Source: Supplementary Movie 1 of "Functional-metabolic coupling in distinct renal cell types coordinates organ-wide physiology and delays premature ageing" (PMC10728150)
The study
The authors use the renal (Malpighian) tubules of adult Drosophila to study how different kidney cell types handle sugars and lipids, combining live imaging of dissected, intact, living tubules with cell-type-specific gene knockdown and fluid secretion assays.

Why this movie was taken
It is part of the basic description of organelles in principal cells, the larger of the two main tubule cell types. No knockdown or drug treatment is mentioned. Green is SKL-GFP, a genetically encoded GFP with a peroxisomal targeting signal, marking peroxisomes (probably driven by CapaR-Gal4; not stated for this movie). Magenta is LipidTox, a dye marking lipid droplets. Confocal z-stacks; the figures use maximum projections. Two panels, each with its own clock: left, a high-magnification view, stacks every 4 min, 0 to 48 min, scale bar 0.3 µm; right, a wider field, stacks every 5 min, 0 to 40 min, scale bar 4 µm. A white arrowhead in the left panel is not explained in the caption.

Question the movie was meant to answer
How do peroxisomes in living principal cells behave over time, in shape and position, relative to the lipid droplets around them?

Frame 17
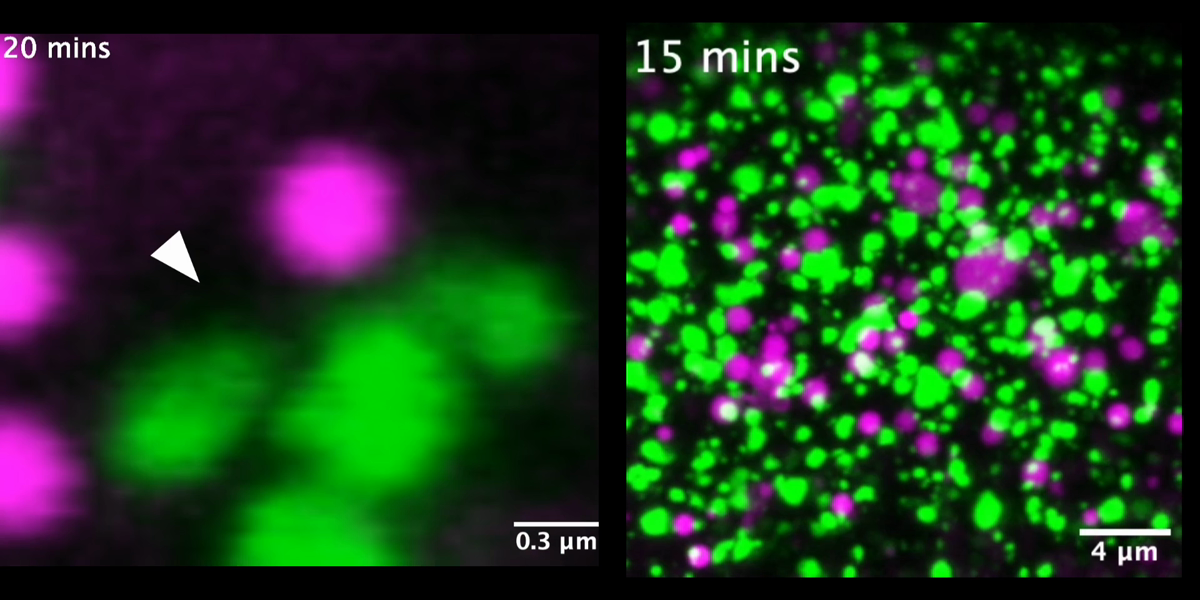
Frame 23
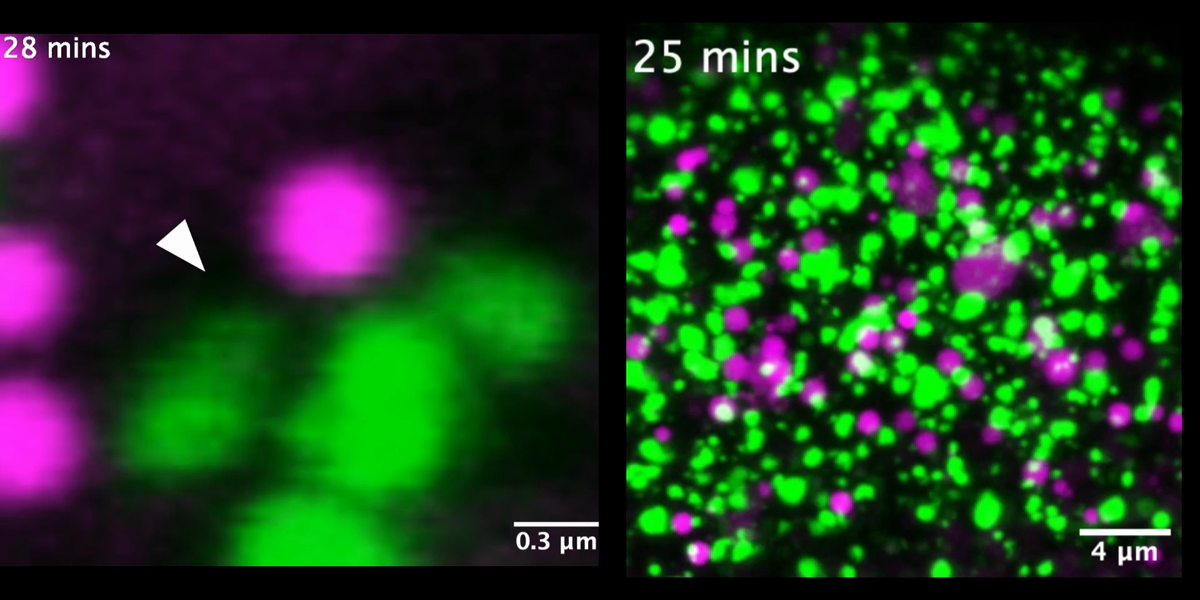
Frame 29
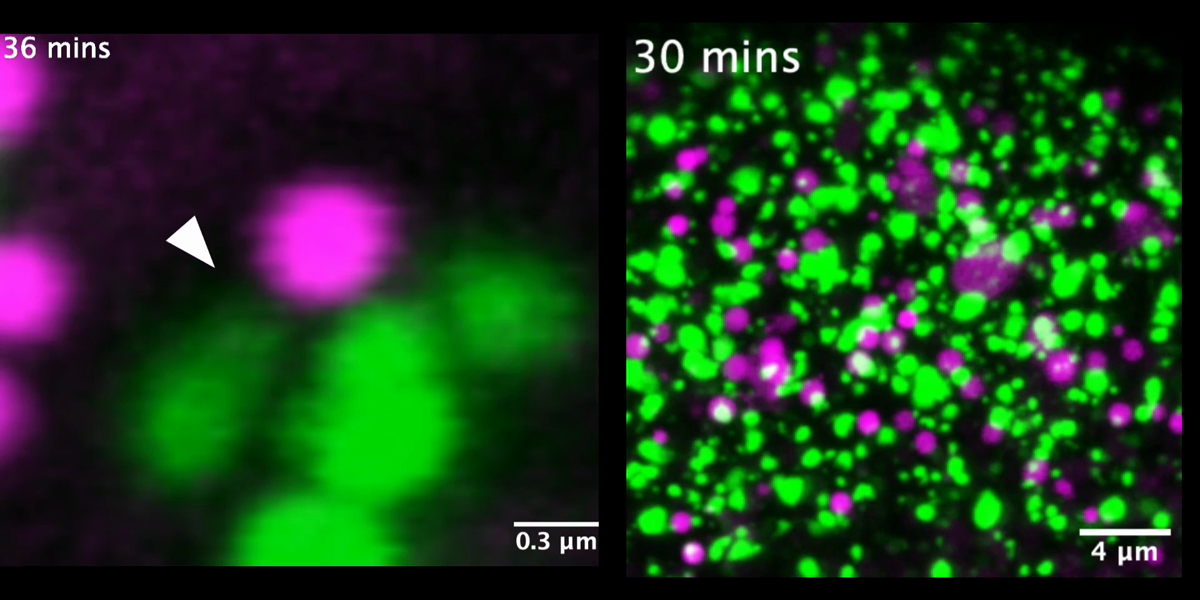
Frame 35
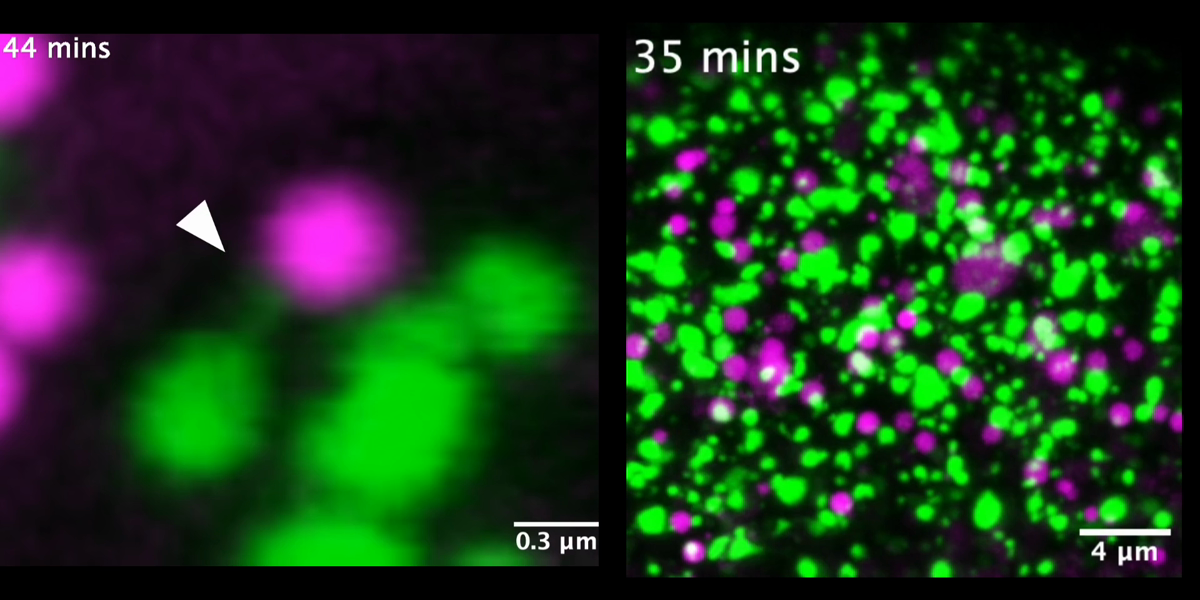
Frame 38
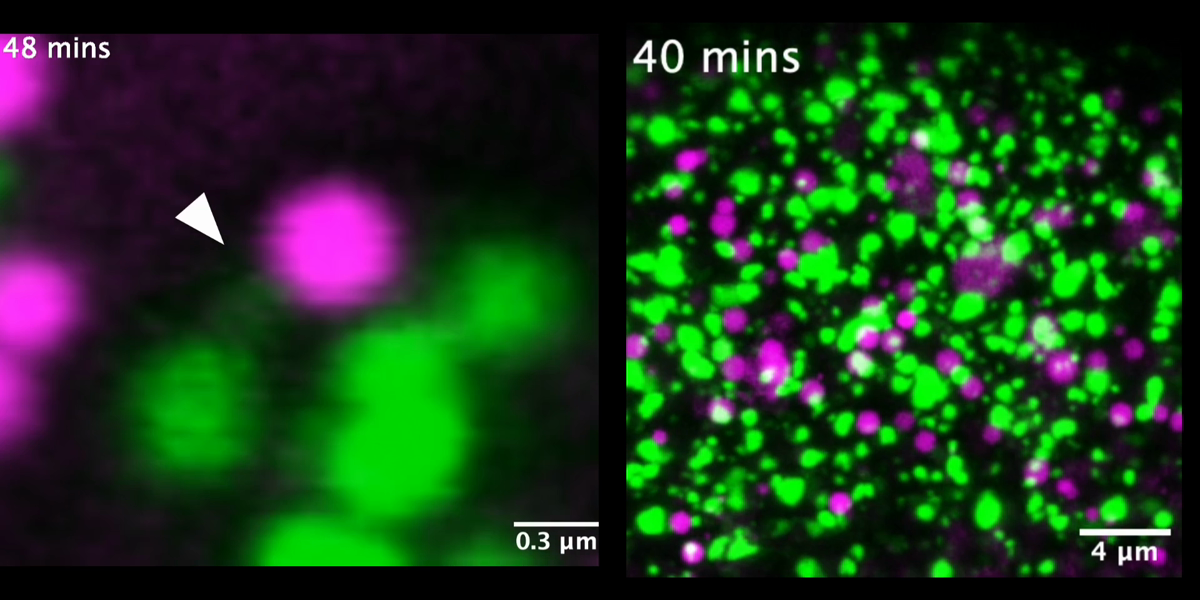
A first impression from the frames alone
Process to the droplet appears as the peroxisome body rounds up, like a tether left by recoil rather than a growing tip. Seen: at 40 min the stretched peroxisome has its lobe next to the droplet. At 44 min most SKL-GFP lies in a compact rounded body, and a faint strand spans the space to the droplet's edge. At 48 min the strand is still there, broader and dimmer. The strand therefore shows up when the body withdraws from a place its lobe had already reached. Inference: the lobe tip may have stuck to the droplet or to a shared partner (ER, microtubule), so that elastic rounding of the body drew out a thin, matrix-poor tube. Most accounts of peroxisomal protrusions describe outgrowth or motor pulling, so an attach-then-recoil origin would be a different route to a pexopodium-like structure. A second dim peroxisome left behind in the gap would look similar.

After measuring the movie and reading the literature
Peroxisome rounds up as strand appears by droplet
In one peroxisome of a living fly kidney cell, a broad lobe reached toward a fat droplet over about 20 minutes and then shortened, and in the last two time points a faint strand or blob lay between the rounded body and the droplet.

The count is one peroxisome, one event, two stacks with a strand. The tests that would establish anchoring or recoil (membrane label, contact marker, second-scale imaging, single z slices) cannot be run on this movie, and the partial test that can be run leans against a fixed, passive tip.

What is seen is sound. The file plays one 13-stack series three times. The marked peroxisome stayed more than 530 nm from the droplet until 16 min, then lengthened, and the gap fell to 139 nm at 40 min, helped by the droplet drifting closer. By 44 min its near edge had withdrawn about 130 nm, its far edge only about 40 nm, and it had become shorter and wider. A green ridge of 62-72 grey levels now crossed the gap, against 28-32 and 12-15 beside it; at 48 min it was dimmer and wider. It stood above the body's blur about two- to threefold at 44 min and 1.5- to 2-fold at 48, close to the body.

Two points limit the first reader's account. Outgrowth came first: the lobe advanced for about 20 min, so retraction is not an alternative to outgrowth. And if the strand were only a remnant, signal beside the droplet should stay or fall. Instead it rose from 40 to 44 min within 100 nm of the droplet, and kept rising in the innermost 50 nm even after scaling to body brightness; it also shifted 7-9 degrees around the droplet. Body core brightness rose 29% while neighbours hardly changed, so rotation or focus may contribute.

Partial retraction with a residual extension remains the best single reading, at about 45%. A separate dim body or pinched-off tip has about 25%: at 44 min there is a weak maximum by the droplet with a 10% dip behind it. Further outgrowth has about 15%, rotation or focus 12%. The anchored-recoil version, within the first, has about 10%. Absolute lengths are uncertain because droplets look twice as large in the other panel and movie.

The paper reports dynamic pexopodia-like projections and shows single-time examples and contact counts; its supplement adds nothing on this. I found no mention of the rounding or retraction. The nearest opened work shows peroxisomal protrusions in human cells that sometimes retract quickly, with elasticity suggested. What is left as new is a single descriptive case by a lipid droplet, with its mechanism untested.

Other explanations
(1) Separate dim peroxisome or pinched-off lobe tip in the gap, about 25%. For: weak local maximum beside the droplet at 44 min (70, dip to 63); oblique blob at 48 min. Against: dip only 10% and gone at 48; nothing isolated there at 0-16 min.
(2) A new or further thin outgrowth between 40 and 44 min, alongside rounding, about 15%. For: innermost signal rises through 48 min and shifts angle. Against: the lobe was already near this place at 40 min; 4-min steps do not show growth.
(3) Rotation or focus change of an elongated or two-part peroxisome, about 12%. For: core brightness +29% at 44 min with little neighbour change. Against: brightness was as high at 4 min (max 207), without a strand; a strand persists at 48 min.
(4) Blur, bleed-through or scan jitter alone, about 3%. Against: outlier in direction, off the droplet, oblique, in two stacks.

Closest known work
Nearest: PMC5888202 (opened by passages). Human PEX5-deficient cells with MIRO1; peroxisomal protrusions grow and 'can sometimes quickly retract, suggesting that the peroxisomal membrane has elastic properties'; pulling needs a tethered peroxisome. Same: extension, retraction, elasticity idea. Left as new: one descriptive case of a broad lobe by a lipid droplet rounding up with a faint strand remaining.
PMC10215794 (opened): review of organelle tubules that extend and retract. 
PMC3721060 (opened): plant tubular peroxisomes pulled apart by ER reorganisation, read as tethering; no droplet. 
PMC4740372 (opened): peroxules extend and retract beside mitochondria. 
PMC4809892 (opened): optical tweezers test peroxisome-chloroplast tethering. 
PMC9612070 (opened): models pexopodia as protrusions into the droplet core, a different structure from a strand across cytoplasm. 
PMC6989686 (opened): KIFC3-driven peroxisome-droplet contact; no protrusion sequence in passages read. 
Binns 2006 could not be opened.

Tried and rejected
False replicates from looping removed. Bleed-through subtracted. Halo tested by direction. Tip-position and brightness test against droplet and neighbours: contradicted my first statement that signal beside the droplet was already similar at 36-40 min, which I withdraw; it rises from 36 to 44 min. A shoulder at 36 min is confounded by the neighbour and lobe blur. No gap proving a separate body was found; continuity is not proved either.

